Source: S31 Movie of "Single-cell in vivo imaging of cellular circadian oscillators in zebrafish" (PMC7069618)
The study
The authors made a transgenic zebrafish, Tg(nr1d1:VNP), in which the promoter of the clock gene nr1d1 drives a short-lived, nuclear fluorescent protein (Venus-NLS-PEST). They image live larvae by two-photon microscopy, trace single cells, and compare fish raised in light-dark cycles with fish raised in constant darkness.

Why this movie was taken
It shows the pineal gland of one larva (DD fish 7) raised in constant darkness, imaged from 5 days postfertilization every 2 hours for one day. Green is the reporter; brightness reflects nr1d1 promoter activity. The 12 side-by-side panels are the 12 time-point image stacks, presumably earliest at left. Playback (57 frames) most likely steps through depth, with all time points shown together, rather than through time; the caption does not say so. Stacks were computationally aligned, which probably explains the tilted or cut black edges. The larva was held in agarose at about 28 °C, viewed from the dorsal side. No clock or scale bar is given.

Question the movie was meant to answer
In a larva raised without light, how does reporter brightness in individual pineal cells behave across one day, and do cells behave alike?

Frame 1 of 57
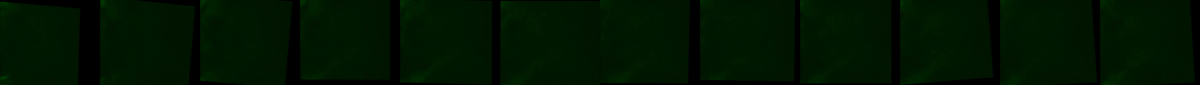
The zebrafish pineal sits just beneath the skull roof and contains photoreceptor cells that sense light directly, carry their own circadian clocks and drive night-time melatonin synthesis. In the vertebrate clock, Clock–Bmal proteins activate genes including per, cry and nr1d1; Per and Cry then shut that activation down, while Nr1d1 represses bmal, so the loop takes about a day. Here the nr1d1 promoter makes Venus-NLS-PEST, which collects in nuclei and is degraded quickly, so each nucleus should brighten and fade with its own promoter activity, with some lag for protein synthesis, maturation and decay.

Light normally sets these cellular clocks to a common phase. This larva was raised without it, so the test is whether single cells still cycle, and whether they do so together. A flat average could hide cells cycling out of step, which is why individual nuclei must be followed.

At this plane no reporter-positive nucleus can be resolved at any of the 12 time points; the tissue gives only weak, diffuse signal with slightly brighter patches. The plane probably lies at one end of the stack, outside the main group of expressing cells, so this dimness does not show that their clocks are silent.

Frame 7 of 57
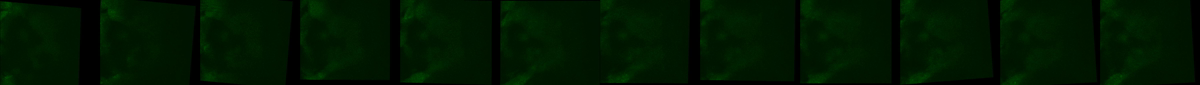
The focal plane is moving into more strongly fluorescent tissue, rather than the clocks turning up together. Diffuse signal rises gradually in all 12 panels, and much the same pattern of brighter patches around a darker region recurs in most of them. If the panels are samples two hours apart, a circadian rise would brighten some and dim others, so this parallel change strengthens the reading that playback steps through depth.

The recurring patches show that the same tissue architecture persists through the day. They are broad and soft-edged, unlike compact nuclei filled with Venus-NLS-PEST, so they are probably autofluorescent or weakly expressing tissue around the gland, perhaps with blurred light from nearby cells. Inside the darker region a faint rounded spot is just emerging at the same place in most panels, probably the first expressing nucleus seen from above its focus. The darker region is therefore more likely part of the gland than an empty space, although a vessel or the pineal lumen could contribute.

The spot is still too faint for differences between panels to count for or against cycling.

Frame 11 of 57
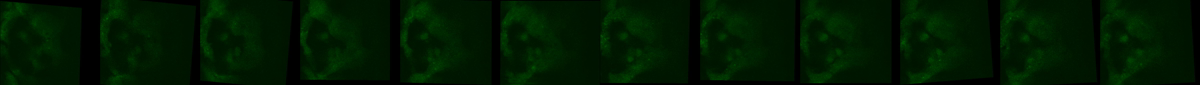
The first reporter-positive cells are probably coming into focus: compact, rounded spots, as expected of nuclei filled with Venus-NLS-PEST, sharpen in place out of the earlier haze. The clearest lies within the dark region, with a smaller group beside it. They brighten steadily over successive frames in most panels at once, which fits the focal plane reaching them rather than their promoters switching on together.

The dark region now has a firmer edge, rimmed by diffusely fluorescent tissue. A lone spot inside it suggests that the region is not simply an empty lumen or vessel; it may contain cells with little nr1d1 promoter activity, whose nuclei stay unseen.

The central spot recurs in a similar place in most panels, making it the first candidate for tracing one cell across the day. It looks weaker in the earliest panels, but imperfect depth alignment could do that as easily as a rise in promoter activity, so rhythm cannot yet be judged.

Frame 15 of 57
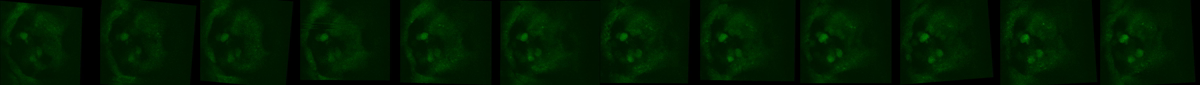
At least three cells now have nr1d1 promoter activity high enough to mark them individually: one at the central spot and two neighbours in the small group, whose Venus-filled nuclei have sharpened with compact outlines. They keep their positions relative to one another in most panels, so the same cells can probably be matched through the day. Their gradual brightening with each step still reflects focus.

The comparison between panels is becoming informative. The central spot is only slightly dimmer in the second and third panels than in the first, then climbs to about one and a half times its starting level above background. If the panels run in time order, this is mainly a rise through the day with a shallow early dip, which could be part of a clock cycle or a steady increase as the cell matures. Depth mismatch remains possible until its whole depth has passed.

The two neighbours also look stronger in later panels but stay dimmer than the central cell, perhaps through different promoter output or because they lie slightly deeper.

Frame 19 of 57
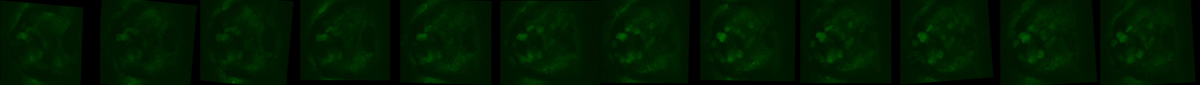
More nr1d1-expressing cells are entering the plane, packed tightly enough that single-cell tracing depends on separating neighbours. The central spot is really at least two adjoining cells: a dimmer nucleus beside the bright one becomes nearly as prominent as the first fades, so part of the spot's difference between panels could reflect which neighbour was in focus. Another elongated nucleus emerges just beside this pair, and the lower group gains at least one member. The diffuse rim weakens meanwhile, as expected when focus moves on.

Several nuclei are clearer in the later panels than in the second and third. If the panels run in time order, these cells' promoters probably become more active as the day proceeds. That shared increase need not be a clock rhythm: pineal cells still maturing at this age could be raising nr1d1 expression steadily, without an oscillation. Only a clear later decline in the same nuclei would favour cycling.

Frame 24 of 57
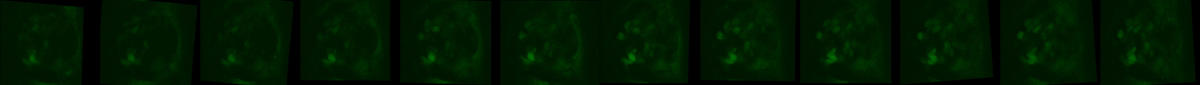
A deeper set of nr1d1-expressing cells is now in view, and they do not all report the same promoter activity. The upper pair shrinks to one compact nucleus as its neighbour leaves focus, while a nucleus cluster in the lower group becomes the brightest structure in most panels. In the middle panels it has a notched outline, probably from two touching nuclei.

This lower cluster is already bright in the first panel, where most other nuclei are faint, and only slightly weaker in the second and third. It then brightens by about the seventh panel, over the same panels in which many scattered nuclei first become distinct. If the panels run in time order, the cells share a rise from unequal starting levels, which speaks more for different baseline output than for different clock phases.

A thin curved rim, probably the border of the gland or a neighbouring tissue, is clear in several early and middle panels but weak in the last few. The panels may therefore not be matched exactly in depth, so the shared rise still needs whole-nucleus measurements.

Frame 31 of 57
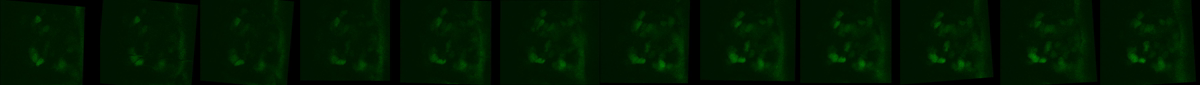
The plane is passing through successive layers of nr1d1-expressing pineal cells. An isolated rounded nucleus beside the upper group dims steadily to nothing over several steps in the middle and later panels, as expected when focus leaves a nucleus rather than its promoter shutting off. Meanwhile, compact or elongated nuclei sharpen near the top, and the lower cluster changes from a notched clump to a bent row, so it contains several touching cells.

The border tissue and the bent row appear a few steps sooner in the early panels than in the later ones. This strengthens the suspicion of a depth offset, so some of the late rise I described earlier may come from comparing different layers.

Offset probably does not explain everything: over this whole depth range, the second to fourth panels show few bright central nuclei, while later panels show many. The lower cluster stays prominent throughout, including the first panel, which suggests that cells differ in baseline promoter activity, in phase, or both.

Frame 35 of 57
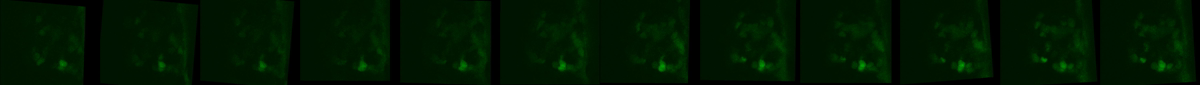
A second group of nr1d1-expressing cells now dominates, beside the bent row described earlier, and its members carry unequal amounts of reporter. In a late panel, one elongated nucleus, or two stacked nuclei, brightens and sharpens while its flanking neighbours gain definition but stay much dimmer. Because these cells share one time point, an offset between panels cannot explain the contrast; different promoter output or phase probably does, unless the neighbours' centres lie deeper.

The bent row leaves focus cell by cell: its outer nucleus fades first, while the inner one shrinks to a compact remnant. The row is nearly lost in panels two to seven but persists in the later ones, which again suggests a small depth offset, though brighter late nuclei would also stay visible longer.

The second group is visible in all panels, dips only slightly from the first to the second and third, and then climbs well above its starting level. If the panels are in time order, this looks more like a rise after a shallow early dip than a return to an earlier high point, so it gives little evidence of cycling by itself.

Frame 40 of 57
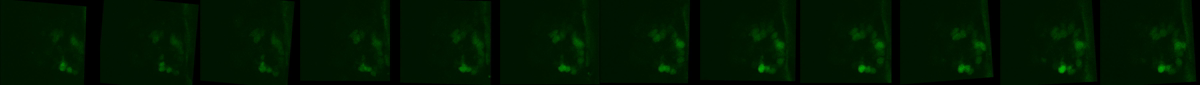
The brightest part of the second group is at least two stacked cells, each with its own nr1d1 output. In a late panel, the upper part of the elongated shape shrinks and fades while a rounder, brighter nucleus sharpens directly beneath it. The flanking neighbour nearer the old bent row fades without ever approaching that brightness, so a deeper centre does not explain its dimness. That favours a real difference in promoter output or clock phase between adjacent cells. The neighbour on the other side sharpens into a small, lobed cluster but remains dimmer.

The row's last nucleus dwindles almost to nothing as focus leaves it, while a broad, lobed cluster near the gland's border and a dimmer one above gain definition. Both are probably several packed nuclei. They are weak in the first few panels and stronger from about the sixth onward, whereas the second group is already evident in the first. If the panels run in time order, cells share a late rise from unequal starting levels, although depth offset may contribute.

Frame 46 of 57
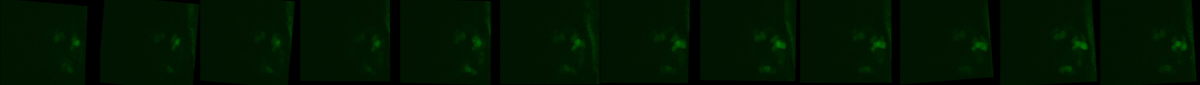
The remaining nr1d1-expressing cells are thinning out as focus nears the deep side of the group, and the cluster near the gland's border now dominates. In a late panel, this cluster separates into a compact nucleus nearest the border, which sharpens first, and adjoining inner nuclei that gain definition later. A small lone nucleus between the groups and the lobed upper cluster sharpen briefly, then fade.

In the second group, the rounded nucleus dims while its neighbour strengthens until the two nearly match, then both fade. My earlier remark that this neighbour stays dimmer was therefore partly a depth effect, although it never reaches the rounded nucleus's peak, so promoter output still probably differs.

The border cluster is distinct in every panel, including the first, so its earlier weakness there was also partly depth. It still looks stronger from about the eighth panel onward. If the panels run in time order, that supports rising reporter late in the day, but without a clear later decline it does not establish a rhythm.

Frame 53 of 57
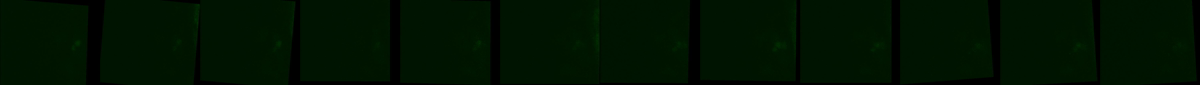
The deepest nr1d1-expressing cells of this group are leaving focus, and their order of disappearance shows that the border cluster contains at least three nuclei. In a late panel, the nucleus nearest the border fades first, while two inner nuclei separate clearly and then dim together. The upper and lower clusters vanish too. Because the loss occurs in every panel, it reflects depth rather than promoters shutting off.

The inner pair is visible in the first three panels and is still detectable there about as long as in later ones. The border-side nucleus, by contrast, is prominent mainly in later panels. The late strengthening I ascribed to the whole cluster may therefore belong largely to that one cell, which would mean neighbours differ in phase or output. The cluster's whole depth has now passed without a separate bright nucleus at that site in the first six panels, so depth offset alone is an unlikely explanation, although a dim nucleus could be merged with its bright neighbour.

The pair persists unevenly, fading sooner in the fourth, sixth, tenth and twelfth panels than in some neighbours. That irregularity suggests depth mismatch more than a smooth daily rhythm.

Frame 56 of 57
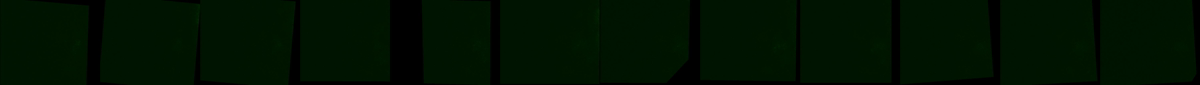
The last nr1d1-expressing cells have left focus. The inner pair near the border blurs in every panel, lingering longest as a soft patch in a few, such as the eighth, and ends as little more than haze. Because all time points lose it within three steps, this is the deep limit of the reporter-positive group, not promoters shutting off. The fifth and seventh panels also lose part of their area abruptly, as expected if stacks were rotated in three dimensions and the plane is cutting their tilted ends. That supports playback through depth.

With the whole depth now seen, the cells prove to share much of their time course despite very unequal reporter levels. In 32 nuclei that can be matched at all 12 time points, the typical signal dips by about a tenth after the first panel, stays low to the fourth, rises about 1.6-fold by the eighth to eleventh and eases slightly in the last. Light is thought to synchronize cellular clocks that otherwise run out of phase (PMC4009245). Strong clocks at scattered phases should not give so similar a curve, so these cells look more like a population with a shared slow rise, although one day cannot tell a developmental increase from one slow cycle.

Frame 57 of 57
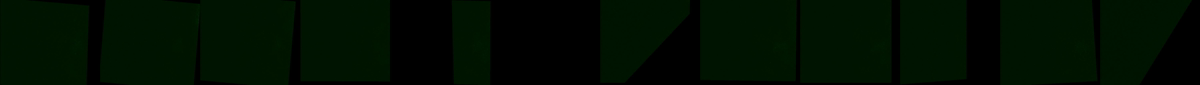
No nr1d1-expressing cell is resolved at this last plane, so the pineal clocks show nothing new. The sixth panel goes completely black in one step, losing even the faint tissue background along with the last haze of reporter. A promoter switching off would leave that background, and Venus would fade only as it was degraded, so this is missing data, not silent cells. The fifth, seventh, tenth and twelfth panels lose large parts in the same step, while the others stay nearly whole.

Because the stacks end at different depths and tilts, the larva probably shifted or grew slightly between time points, and alignment compensated. The nuclei above were nevertheless well matched: nearly all stay within two steps of their usual depth, so mismatch cannot produce their shared late brightening. The tissue rim beside the gland does not brighten with them, which argues against a general change in imaging gain.

The movie therefore supports unequal reporter levels and a largely common rise more firmly than any rhythm. Some nuclei lose a fifth or more of their signal by the last panel while others are still at their maximum, so cells do differ in their late course. Whether those declines are the falling phase of a clock needs recording beyond one day.

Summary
Pineal cells carry their own clocks: Clock–Bmal proteins activate nr1d1, Per and Cry later shut this activation down, and Nr1d1 represses bmal. Short-lived Venus in each nucleus reports nr1d1 promoter activity with some lag. The 57 frames step through depth, since the same nuclei enter and leave focus together in every panel. Time runs across the panels, almost certainly from 0 to 22 hours after imaging began at 5 days postfertilization: neighbouring panels resemble each other most, and the twelve-hourly movies of the same study are laid out left to right.

No expressing nuclei are resolved at frame 1. A first faint spot emerges around frame 7 inside a dark region, and nuclei sharpen by frames 11–15. Tightly packed cells fill frames 24–40, the border cluster dominates by frame 46, and all cells are lost by frames 56–57. Appearance and loss in all panels together reflect focus, not promoters switching.

Neighbouring nuclei differ severalfold in brightness. Followed through their full depth, they typically dip about a tenth after the first panel, stay low at 2–6 hours, rise about 1.6-fold by 14–20 hours and ease slightly at 22 hours. The tissue rim does not brighten with them, so the rise belongs to the reporter.

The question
Largely answered for this one day. Cells differ in level but behave much alike in time: of 32 nuclei matched at all time points, 31 brighten from the early trough to the later panels, and most follow the group curve closely. Both initially bright and initially faint nuclei take part. Differences remain late: about a third lose a fifth or more of their maximum by the last panel, while others hold at their peak.

Earlier work proposed that, without light, single pineal clocks run out of phase (PMC4009245). Strong clocks at scattered phases should peak at many times of day, which these nuclei do not. They therefore give no support to desynchrony. In two larvae raised in light-dark cycles in the same study, most nuclei rise from the first panel, peak near the fifth to seventh and fall back toward their starting level. Here the typical nucleus stays near its maximum, as expected of a developmental rise with a weakened rhythm. It does not prove it: one larva over 22 hours cannot separate a developmental rise from one slow, shared cycle.

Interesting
First, touching cells differ in reporter level (frames 35–40). They may be different cell types or maturation stages; different clock phases are less likely, because their time courses run largely in parallel. I am confident of the difference, but not of its cause. Combining the reporter with photoreceptor and projection-neuron markers, then tracing whole nuclei for several days, would separate these.

Second, most nuclei dip between the first and second time points, before rising. Nearly all matched nuclei in two other dark-raised larvae also dip there, whereas nearly all in the two light-dark larvae rise. Handling or light during mounting may have briefly raised expression in dark-raised cells, or the dip may be a residual rhythm. I am confident of the dip but not of its cause. Starting the imaging at different hours would tell them apart: a handling response should follow the start of imaging, and a clock should follow the time of day.

Third, the nucleus nearest the border has no separate peak in the first six panels but becomes as bright as its inner neighbour later (frames 42–48). It could be a recently differentiated cell starting nr1d1 expression, or one responding to imaging light, since pineal cells are photosensitive. Confidence is moderate, because a dim early nucleus could be merged with its neighbour. Birth-dating could test maturation; comparing larvae imaged repeatedly with larvae imaged only once, late, could test light.

